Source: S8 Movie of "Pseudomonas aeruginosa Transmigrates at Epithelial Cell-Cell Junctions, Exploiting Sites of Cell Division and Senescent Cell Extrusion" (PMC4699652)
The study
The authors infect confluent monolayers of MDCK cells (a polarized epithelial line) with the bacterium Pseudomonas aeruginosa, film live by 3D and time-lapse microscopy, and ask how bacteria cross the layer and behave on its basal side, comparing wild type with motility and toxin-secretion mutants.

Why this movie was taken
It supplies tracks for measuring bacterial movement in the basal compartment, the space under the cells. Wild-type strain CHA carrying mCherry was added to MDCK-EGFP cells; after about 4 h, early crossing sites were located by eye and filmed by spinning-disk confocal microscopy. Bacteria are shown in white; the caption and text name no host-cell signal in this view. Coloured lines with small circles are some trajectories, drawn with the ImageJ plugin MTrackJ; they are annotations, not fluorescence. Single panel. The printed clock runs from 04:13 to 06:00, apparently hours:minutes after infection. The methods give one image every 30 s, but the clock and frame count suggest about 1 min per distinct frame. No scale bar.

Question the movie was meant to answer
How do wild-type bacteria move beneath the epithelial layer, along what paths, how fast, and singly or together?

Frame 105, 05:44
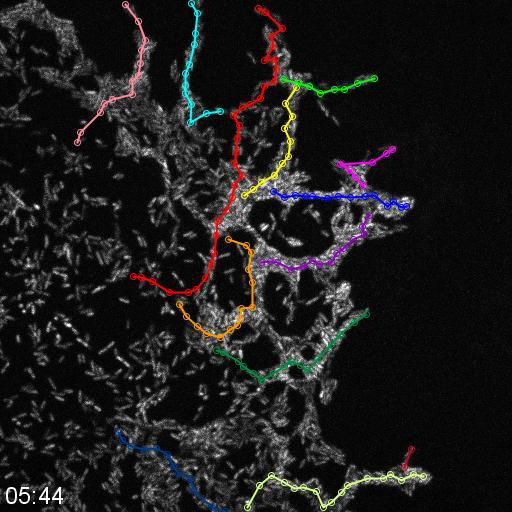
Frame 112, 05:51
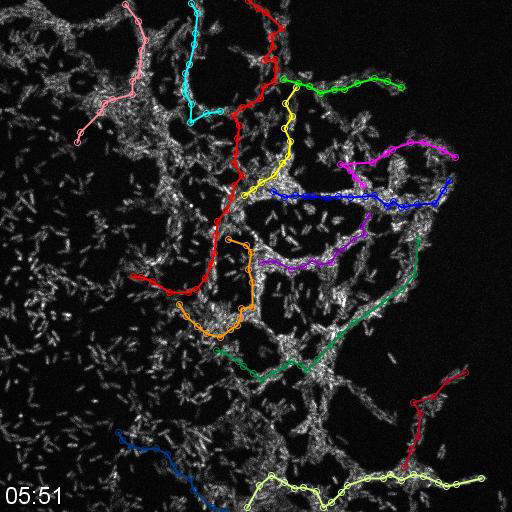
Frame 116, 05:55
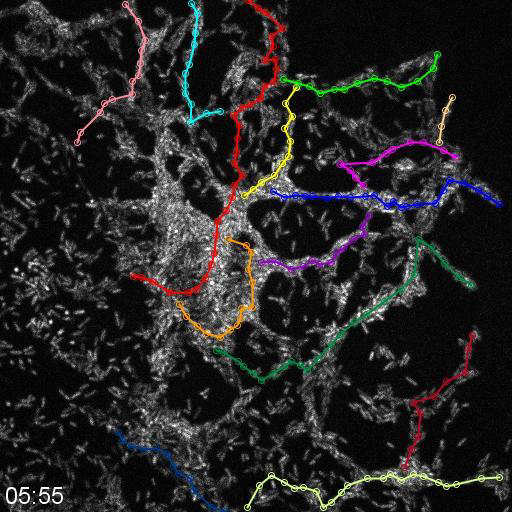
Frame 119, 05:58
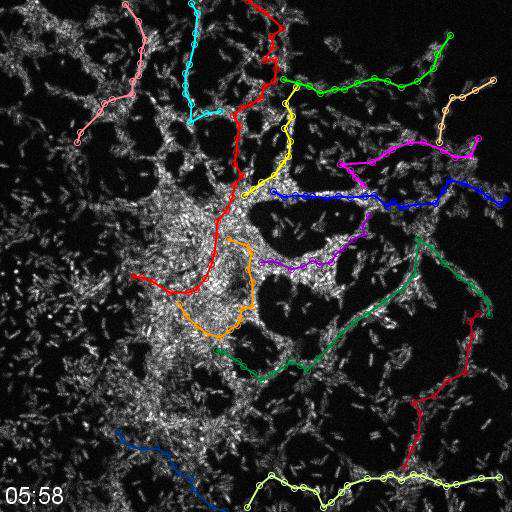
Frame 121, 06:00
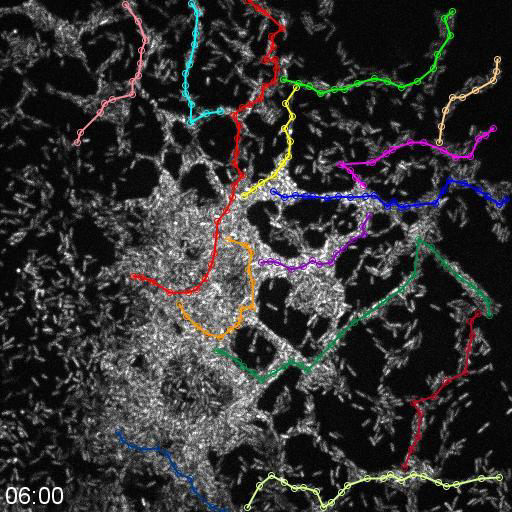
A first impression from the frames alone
The dense mass may be fed from outside the imaged plane, perhaps by a new crossing site. Seen: between 05:51 and 06:00 several patches go from sparse to packed, while the rear keeps scattered rods and files at the front are not obviously depleted. Established knowledge: P. aeruginosa division takes tens of minutes, so growth cannot supply this. Inference: if in-plane neighbours do not lose matching numbers, bacteria must enter vertically, for example through a fresh breach where a host cell dies or detaches, or out of an invaded cell. The notes mostly assume lateral convergence. A new mid-field breach would mean basal spread creates further crossing sites from below.

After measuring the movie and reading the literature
Bacteria suddenly flood the space under cells
In one film, bacteria beneath a cell layer packed a patch of cell-sized gaps within nine minutes, far too fast for growth and without thinning out the rest of the view, but the film cannot tell whether they came from above or from outside the frame.

What could not be tested comes first: this is one plane, one channel, about one frame a minute. Entry from above, flux across borders and host-cell loosening in this field were all out of reach.

The event itself is real, and single. With track drawings masked, signal in the final mass rises 2.7-fold from frame 112 to 121, while 4 of 4 shells around it and the rear strip also end higher. The field rises 1.8-fold; a 30-minute doubling would give 1.2-fold. Background stays flat. Some places did lose: 12 of 64 tiles, the nearest shell briefly, and the rear strip just before the rise. These losses are far too small to pay for the gain. So the bacteria came from outside the visible population.

That does not mean from above. Bacteria entered this field from the left, and its edges stay open. A perimeter estimate shows slow random twitching is too slow, but directed motion at the paper's later speed, or swimming, would cover the peak gain (scale inferred). No second crossing site was seen in 0 of 6 movies.

How the gaps fill gives a weak hint. In 3 of 3 dark footprints the surrounding ring half-fills before the interior, by about 0.5 to 2.3 minutes; the finer outer-before-inner order holds in 2 of 3. Choosing dark footprints favours this order, and entry down an opening junction would look alike. The timing matches the steep part of the paper's mean retraction curve and its 6 h panel, with host signal gone and a one-sided haze. Against a simple loosening account, the labelled cells in S6 and S7 lost actin or focal contacts yet were not packed, 0 of 2; packing lay around them.

An earlier patch tripled in seven minutes and lost more than half in the next seven. Only this one of the two events is complete. It resembles swarming to damaged airway cells in PMC4816407, which peaks at 2-5 minutes and fades by 15, and whose authors suggest supply from above focus and from the side. There is no damage marker here, so the likeness is a lead only.

Verdict: observation confirmed; supply from outside the visible population supported; vertical entry and a new crossing site neither shown nor excluded. Retraction with infiltration is largely in the source paper. What is left as new is two dense minutes-long bursts beneath one layer, one seen to disperse, cause untested. A z-stack with the EGFP channel would decide.

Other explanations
These overlap and can combine. (1) New mid-field breach from above: about 15%. For: gain without matching loss (4 of 4 shells rise). Against: 0 of 6 movies show one; ring before interior in 3 of 3 footprints (this does not exclude entry at junctions); the complete burst dissolved. (2) Lateral supply through the open left and bottom edges alone: about 35%. Perimeter estimate (hull 969 px; about 0.25 um/px, inferred from leader steps of about 8 px/min and the paper's 2.2 um/min): random motion at 2.2 um/min gives 68-100k/min, at 6.7 um/min 207-306k/min, all inward at 6.7 um/min 649-960k/min; measured peak 534k/min. So slow random twitching fails; directed fast motion or swimming suffices. The rear and 0-40 px dips and later edge rises (left 131k to 224k, bottom 252k to 410k) fit lateral supply in part. (3) Transient chemotactic swarming to dying cells, as a contributor: about 35%. For: minutes scale, and rise and fall in 1 of 2 events. Against: no damage marker; the late event is not seen to fall. (4) Growth: under 3%. (5) Focus or display change as the whole cause: about 5%.

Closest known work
PMC4816407 (opened, passages) is nearest: P. aeruginosa swarm to scratch-damaged CF airway cells within 20-60 s, peak at 2-5 min and leave by 15 min, needing flagellum and chemotaxis; the adjacent nonwounded region did not change, and its authors say supply likely came from above focus and from the sides. Differs: scratch wound, bacteria over the cells, no basal spread. PMC4699652 (opened): source; general infiltration and retraction. PMC10062669 (opened, passages): review; toxin-driven retraction eases access to adjacent cells. PMC5770805 (abstract opening only). Left as new: two minutes-long dense bursts beneath a layer, one seen to disperse, in one film; their cause is untested. Three searches do not establish absence from print.

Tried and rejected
Growth (x1.23 expected; x1.8 field, x2.7 mass). Display rescaling (background flat). Reshuffling within the view as the full supply (4 of 4 shells and rear end higher). Following individuals: rear frame-to-frame correlation is only 0.42, so border flux was not measured. S1 as a z-test: one jump from few to very many basal bacteria. Dropped from my first version: that patches in S6 and S7 pack where actin and contacts are lost (0 of 2 labelled cells packed), and strict edge-to-centre order (2 of 3, one tie).

